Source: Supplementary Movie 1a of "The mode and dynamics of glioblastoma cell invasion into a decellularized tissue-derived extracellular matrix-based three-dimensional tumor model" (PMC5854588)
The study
The authors make hydrogels from decellularized brain tissue of glioblastoma patients (pdECM, blended 10:1 with collagen), embed tumorspheres of patient-derived glioblastoma cells (human) in them, and compare cell behaviour with that in plain collagen gel.

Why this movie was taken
It belongs to the basic time-lapse recordings of tumorspheres in the two gels. A single tumorsphere is shown in one panel. The image appears to be transmitted light, greyscale, with no fluorescent marker; no drug is mentioned for this movie. Which gel is shown is unsure: the caption gives only the movie number, and the text cites Movie S1a beside a statement about collagen, but does not label the file. The printed clock (h:min:s) runs from 0 to 72 h; 289 frames implies about 15 min per frame. The scale bar has no printed length; the related still figure uses 100 µm, so that value is likely but not confirmed.

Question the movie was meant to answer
How do the tumorsphere and its cells behave in the surrounding gel over three days, and what shapes and movements do individual cells show?

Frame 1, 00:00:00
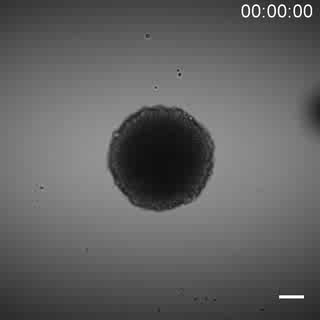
The system is a ball of patient-derived human glioblastoma cells held together by cell-cell adhesion and embedded in a fibrous gel, either plain collagen or collagen blended with decellularized patient brain matrix; the movie does not say which. In other work, glioblastoma cells leave such spheres by extending actin-rich protrusions, gripping the matrix through integrins, pulling with actomyosin, and squeezing through or digesting the pores. Whether a cell leaves depends on the balance between its hold on its neighbours and its traction on the gel, so the recording probes how the surrounding matrix sets the timing, shape and path of escape over three days.

At time zero the cells are still a compact, cohesive tumorsphere. Its margin is nearly circular and only slightly bumpy where surface cells bulge, and no protrusion is resolved. A few small specks lie in the gel; without any shape to judge by, loose cells among them cannot yet be told from debris. The many stacked cell layers block transmitted light, so only cells in the thin rim can be made out. If the bar is 100 µm, the sphere is about 430 µm across, large enough that its core is probably short of oxygen and nutrients, though opacity alone cannot show hypoxia or death. Invasion from the sphere has not visibly begun.

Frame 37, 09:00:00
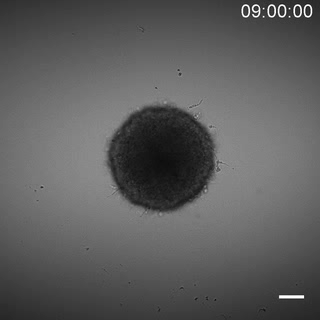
Invasion has begun: rim cells are starting to trade neighbour adhesion for grip on the gel. No clear process is visible at 3 h, but by 4.5 h one cell on the right flank extends a thin one, about 80 µm long if the bar is 100 µm. By 5 h that process is gone and a compact body sits just outside the margin, as if the cell had slipped out of the sphere, then let its process go. It stays beside the rim to 9 h and only sends a thin side process along the margin.

A second cell overtakes it. From about 7.5 h a process grows out of the rim right next to the first cell, and between 8:45 and 9 h a body emerges behind it, so what looks like one branched cell at 9 h is two cells crossing. The order, process first and body after, suggests that an actin protrusion finds a hold, probably through integrins, and actomyosin then pulls the body out.

Elsewhere, a process seen at 6 to 7.5 h becomes a slender cell apparently separated from the sphere by 9 h, and fine processes radiate from the opposite rim. A cell far out in the gel also lengthens and changes shape early on, so at least one cell was loose from the start. Cells emerge singly, not as a sheet, while sphere diameter barely changes, so this is migration rather than bulk growth. The delay may reflect time to build adhesions or loosen matrix.

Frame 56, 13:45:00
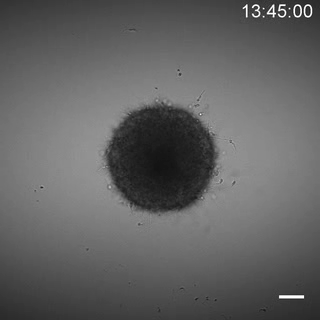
Invasion is spreading from a few pioneers to much of the rim. More surface cells push short, fine processes into the gel, making the margin bristly, while the sphere hardly widens and stays cohesive. This favours individual cells gaining traction over growth pushing the mass outward.

The escaping cells differ in progress. One small cell beside the rim at 9 h travels roughly 100 µm by 13:45 if the bar is 100 µm, about 20 µm/h. It ends with a compact body, a process ahead and a long thin strand toward the sphere, either its own trailing process or a follower's leading one. Another cell moves out and then partly along the margin, perhaps guided by gel fibres, and one from the lower rim detaches. The slender cell seen at 9 h shortens, then re-extends with little net advance, so protrusion alone does not guarantee movement; firm anchorage and rear release are probably needed too. Rounded bodies at the rim could be rounded cells or blebs.

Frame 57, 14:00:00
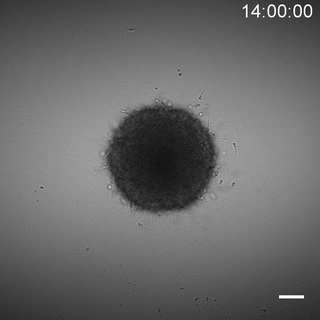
In two escaping cells, extension now gives way to body advance. The cell off the right flank moves its body about 15 to 20 µm in 15 min, if the bar is 100 µm, much faster than its earlier average of about 20 µm/h, and it moves in the direction of its leading process. The strand that seemed to link it to the sphere parts from the body but stays rooted in the rim, keeping most of its length and ending free in the gel. A trailing process that was let go should shrink back toward its own cell, so this is more likely the leading process of a rim cell that had been touching the escaper; a shed remnant of the escaper's tail cannot be excluded. At the upper right, another body moves about 10 µm outward while the tip of its process barely moves, as expected if that tip is anchored and actomyosin shortens the process.

The two cells at the lower right hardly advance, though both show threads pointing back toward the sphere. Finer rim processes and an upper-left cell are clearer, but focus or image sharpness could contribute. The sphere remains cohesive and unchanged in width.

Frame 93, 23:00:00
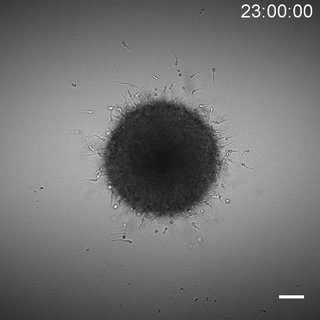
Invasion has become general: cells around the whole rim are now letting go of their neighbours and moving through the gel one by one. Dozens of single cells surround the sphere by 23 h, and many share one form, a compact body with one long thin process, often pointing outward. This suggests stretch-anchor-pull migration, with the process probing ahead and actomyosin probably drawing the body after it.

Speed and direction vary. One cell above the sphere appears to cover about 180 µm between 20 and 23 h (if the bar is 100 µm), roughly 60 µm/h. The loose cell at upper left first moves toward the sphere, then turns back after 20 h, so motility is not strictly outward. Specks nearby stay put, ruling out gel drift.

The sphere is also about 6% wider, gradually, while staying cohesive; proliferation, loosening or crowding of cells at the rim could each contribute.

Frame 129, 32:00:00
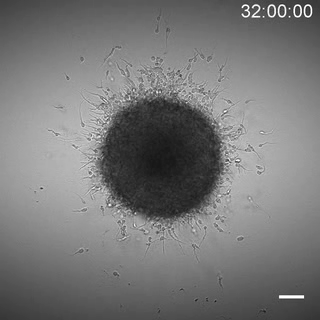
Escape has shifted from scattered departures to a steady outflow, with surface cells entering the gel faster than they disperse. From about 26 h, bodies accumulate above the sphere, and by 32 h they form a crowded zone roughly 100 µm deep across the upper rim (if the bar is 100 µm). The rest of the rim sheds cells more sparsely. Even here, separate bodies and processes remain resolvable, so this looks like a dense stream of individuals rather than a sheet. Followers may be using fibres aligned or pores opened by pioneers, but local gel differences or better focus there could also cause the asymmetry.

Outside the crowd, cells alternate between travel and pauses. One below the sphere appears to cover about 120 µm outward from 29 to 32 h, near 40 µm/h, while a lower-right cell seems to retract its process and round up in place, either pausing or preparing to divide.

The sphere widens another 6% or so despite losing cells, so proliferation or loosening probably offsets the loss.

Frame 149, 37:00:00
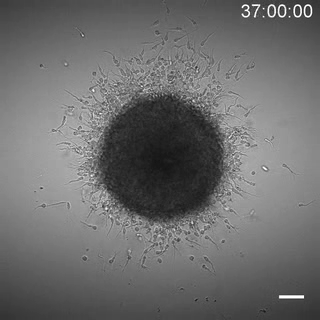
The escaping tumour cells are dividing as well as moving. The lower-right cell that had retracted its process stays rounded in place until 34:30, becomes two-lobed by 34:45, and splits into two bodies by 35:30; each daughter then grows its own process and they move apart in different directions. Human glioma cells in brain slices likewise stop to divide and send their daughters off in opposite directions [PMC6503361]. Proliferation therefore adds at least some cells to the invading population.

The outflow now comes from nearly the whole rim. The crowded zone above the sphere deepens to about 150 µm (if the bar is 100 µm), and the flanks and lower rim fill with separate bodies and processes, advancing at about the same pace without closing the gap. The sphere stays cohesive and widens only about 3%, so dispersal, not swelling, drives this expansion.

The motor cycle is uneven. One lower-right cell travels over 200 µm, first rapidly along its outward process and then turning. A left-side cell advances about 35 µm/h, while a second cell behind it pushes a process outward along the leader's path and touches it by 37:00. A lower-left cell rounds up, regrows a process in a new direction by 35:00 and rounds again by 37:00, almost in place and without dividing.

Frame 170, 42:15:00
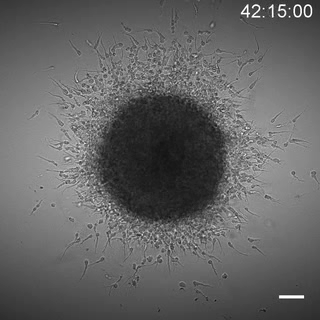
The tumour cells now form a nearly continuous invading halo as supply from the sphere keeps filling the gel behind the leaders. The crowd above deepens to about 200 µm or more (if the bar is 100 µm) and still leads; the flanks and lower side, at roughly 150 µm, advance at the same pace but do not yet catch up. The front gains only about 10 to 13 µm/h on every side, well below the 20 to 60 µm/h of travelling cells, probably because cells pause, turn and take turns leading.

Most outermost cells keep a compact body with the process pointing outward. This shared orientation may follow radially pulled fibres or a gradient away from the crowd, but neither is visible here. A cell far at upper left appears to advance about 120 µm, roughly along its process.

The lower-left cell stays rounded for over two hours, then regrows a long process from 39:15 almost in place, so it was pausing, not dying or dividing. The second cell beside it at 42:15 is not a daughter: it comes from the sphere's side and only then reaches the first cell with its process.

The sphere stays cohesive and keeps widening slowly, by about 3 to 4%, much as in the previous interval, so proliferation or loosening more than makes up for the cells lost.

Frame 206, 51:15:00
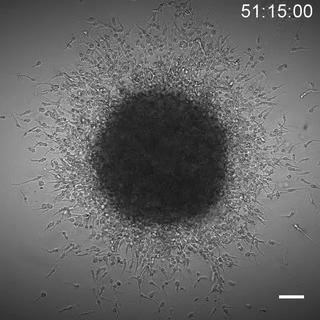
The tumour cells keep leaving the sphere on every side, and all sides now move outward at a similar pace. If the bar is 100 µm, the crowded front gains roughly 65 to 85 µm, about 7 to 9 µm/h, slightly more below than above, where the crowd loosens outside a dense inner band. The upper crowd therefore keeps most of its lead: its early start is preserved rather than amplified, which suits a one-off head start, or an early local difference in the gel, better than a lasting advantage in speed.

Outward spread remains a loose movement of individuals. Many outer cells still point a thin process away from the sphere, but others lie sideways or look rounded, so any outward cue, whether radial fibres or a gradient, only biases their direction. Some outer cells now reach the edge of view, so the fastest may be going uncounted.

The sphere keeps widening, by roughly 6%, despite the exodus. Proliferation or loosening could replace lost width, though cells crowding the rim blur the boundary. Its centre passes about 40% more light while the cell-free gel brightens only about 6%, so exposure does not explain it; the mass is probably flattening or thinning as cells leave.

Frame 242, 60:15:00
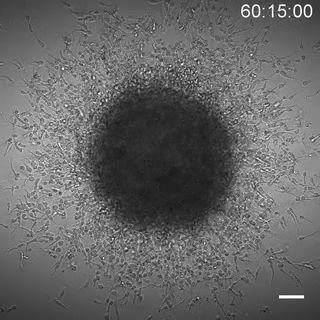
The glioblastoma cells are still streaming out singly, and the halo is becoming even on all sides. If the bar is 100 µm, the crowded front advances fastest at the left flank, by about 100 to 130 µm or 11 to 15 µm/h, against roughly 9 µm/h at the right flank and below. Above, it reaches the edge of view, so its true extent is unknown, but the other sides now fill the outer gel almost as densely. Steady supply from behind, plus pausing and turning, probably keeps this front slower than individual travelling cells.

At lower right, a compact cluster seen at about 55:45 has opened by 60:15 into several elongated cells with long processes fanning outward. They may be sharing a path of pulled fibres or opened pores, though chance convergence is possible. Elsewhere processes point in mixed directions.

The tumorsphere widens about 6%, and its margin becomes a deeper, grainier band of separate-looking bodies. This favours rim loosening as one source of the widening; proliferation probably adds too, since division was seen in an escaped cell, but none can be made out in the mass itself. The core remains too dense to judge its viability.

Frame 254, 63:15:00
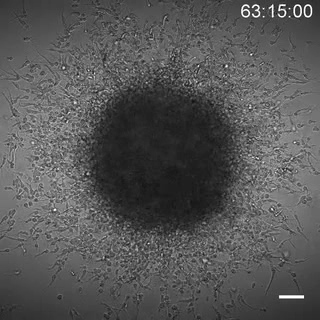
The glioblastoma cells continue the same single-cell outflow, and over three hours the overall halo and sphere width change little, so the interval mainly shows cells exchanging places and shapes within a crowded zone. The newest feature is above the sphere: out of cells already heaped on the upper rim, a dense, narrow column stands out by 62:30 and is still there at 63:15, reaching roughly 130 µm outward if the bar is 100 µm. Cells may be following one another along aligned fibres or opened pores, but cells stacked at different depths could also look like a column. At lower left a few cells also line up one behind another in a short file pointing outward, which fits following along a shared path.

The lower-right fan is rearranging rather than advancing as a group. Its long outermost cell is no longer recognisable at its earlier position, while a process pointing away from the sphere persists. At lower left, what looked like one branched cell parts by 60:30 into two cells that had been touching. One keeps its place with a single outward process, then retracts it and is round by about 62:15, while the other stays beside it. This is a migrating cell going into a pause; it has not divided by 63:15.

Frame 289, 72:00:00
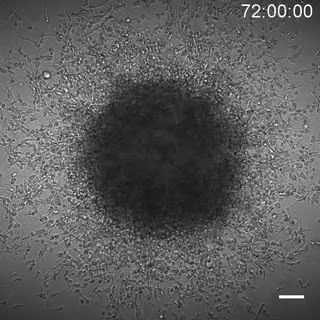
The glioblastoma cells keep streaming out singly to the end of the recording, and the rim continues to feed them. The change is now mostly filling: the outer gel becomes more densely occupied on every side, while the dense part of the crowd moves out only about 30 to 50 µm over these nine hours where it can still be followed at the right and below, near 4 to 6 µm/h if the bar is 100 µm. Because cells already stand at the edge of view at the left flank and above, the leaders cannot be followed, so this apparent slowing may not apply to them.

The dense column above the sphere is lost within a few hours as its cells blend into the surrounding crowd and broadened rim. It was therefore a transient crowding, not a lasting invasion strand. The lower-right fan has also dispersed, while elongated cells at upper left now lie nearly parallel, perhaps along shared fibres.

The tumorsphere widens by roughly 5%, with a grainier margin, which again favours loosening, though proliferation may contribute. At upper left, a refractile cell with a long outward process loses that process between about 69:00 and 69:30, rounds up, swells slightly and then stays put to the end. It may be pausing, preparing to divide or dying; no split is resolved before the recording stops.

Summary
The glioblastoma tumorsphere acts as a reservoir of motile cells: rim cells exchange adhesion to neighbours for grip on the gel and leave one by one. At 0 h the sphere is compact, with no resolved invasion. A first process appears by 4.5 h, separate cells by 9 h, and a bristly margin by 14 h. By 23 h cells leave around the whole rim. A crowd above the sphere takes the lead from 26 to 32 h and keeps it past 51 h; the other sides advance at a similar pace and have filled in by about 60 h. By 72 h cells reach the edge of view.

Many escaping cells have a compact body and one long process; they extend, pull the body forward, pause, turn or round up, and at least one divides in the gel. Actin protrusion, integrin grip and actomyosin contraction probably drive the movement, but no molecule is labelled. Travelling cells cover about 20 to 60 µm/h, and the crowded front mostly about 7 to 15 µm/h, apparently less at the end (if the bar is 100 µm). The dark mass widens steadily, by roughly 50% in all, while staying cohesive.

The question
The movie answers partly. It clearly shows a cohesive sphere shedding individual cells, from few (14:00) to a full halo (37:00, 51:15) to a field crowded to its edges (72:00). Cell shape is best seen at 37:00 and 51:15: mostly compact bodies with one thin process, often pointing outward, plus rounded forms; some apparently branched cells are two cells touching. Movement is intermittent and only biased outward, as the sequences between these frames show. By 72:00 crowding hides individual tracks and fast cells may have left view. The gel is not identified and there is no comparison panel, so the movie cannot show how the matrix changes behaviour.

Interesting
First, the sphere widens while losing cells. Its grainier margin at 72:00 suggests loosening, and its centre lets through more light between 42:15 and 51:15 than exposure can explain, which suggests flattening or thinning; proliferation may add, and halo cells overlying the rim could exaggerate the width. Confidence is high for the widening of the dark mass, low for the cause. Nuclear labelling with EdU and confocal depth imaging would separate these.

Second, the crowd above leads at 37:00 and still leads at 51:15, though all sides then advance at similar rates and look nearly even by 60:15. A head start from local gel structure or an uneven sphere surface would fit, and focus could contribute. Confidence is moderate; fibre reflection imaging across many spheres would test whether early sectors match fibre alignment.

Third, rounding has more than one outcome. A lower-right cell rounds up by 32:00 and divides between 34:45 and 35:30, its daughters leaving in different directions, as reported for glioma cells in brain slices [PMC6503361]. A lower-left cell rounds twice, by about 34:30 and again by 37:00, and each time regrows a process without dividing, so rounding can also be a reversible pause. Confidence is high for the division and moderate to high for the pauses, because each rounded cell stays in place throughout. How often cells divide while invading is unknown; a sparse nuclear and actin label would count divisions, and myosin inhibition would test the role of contractility.

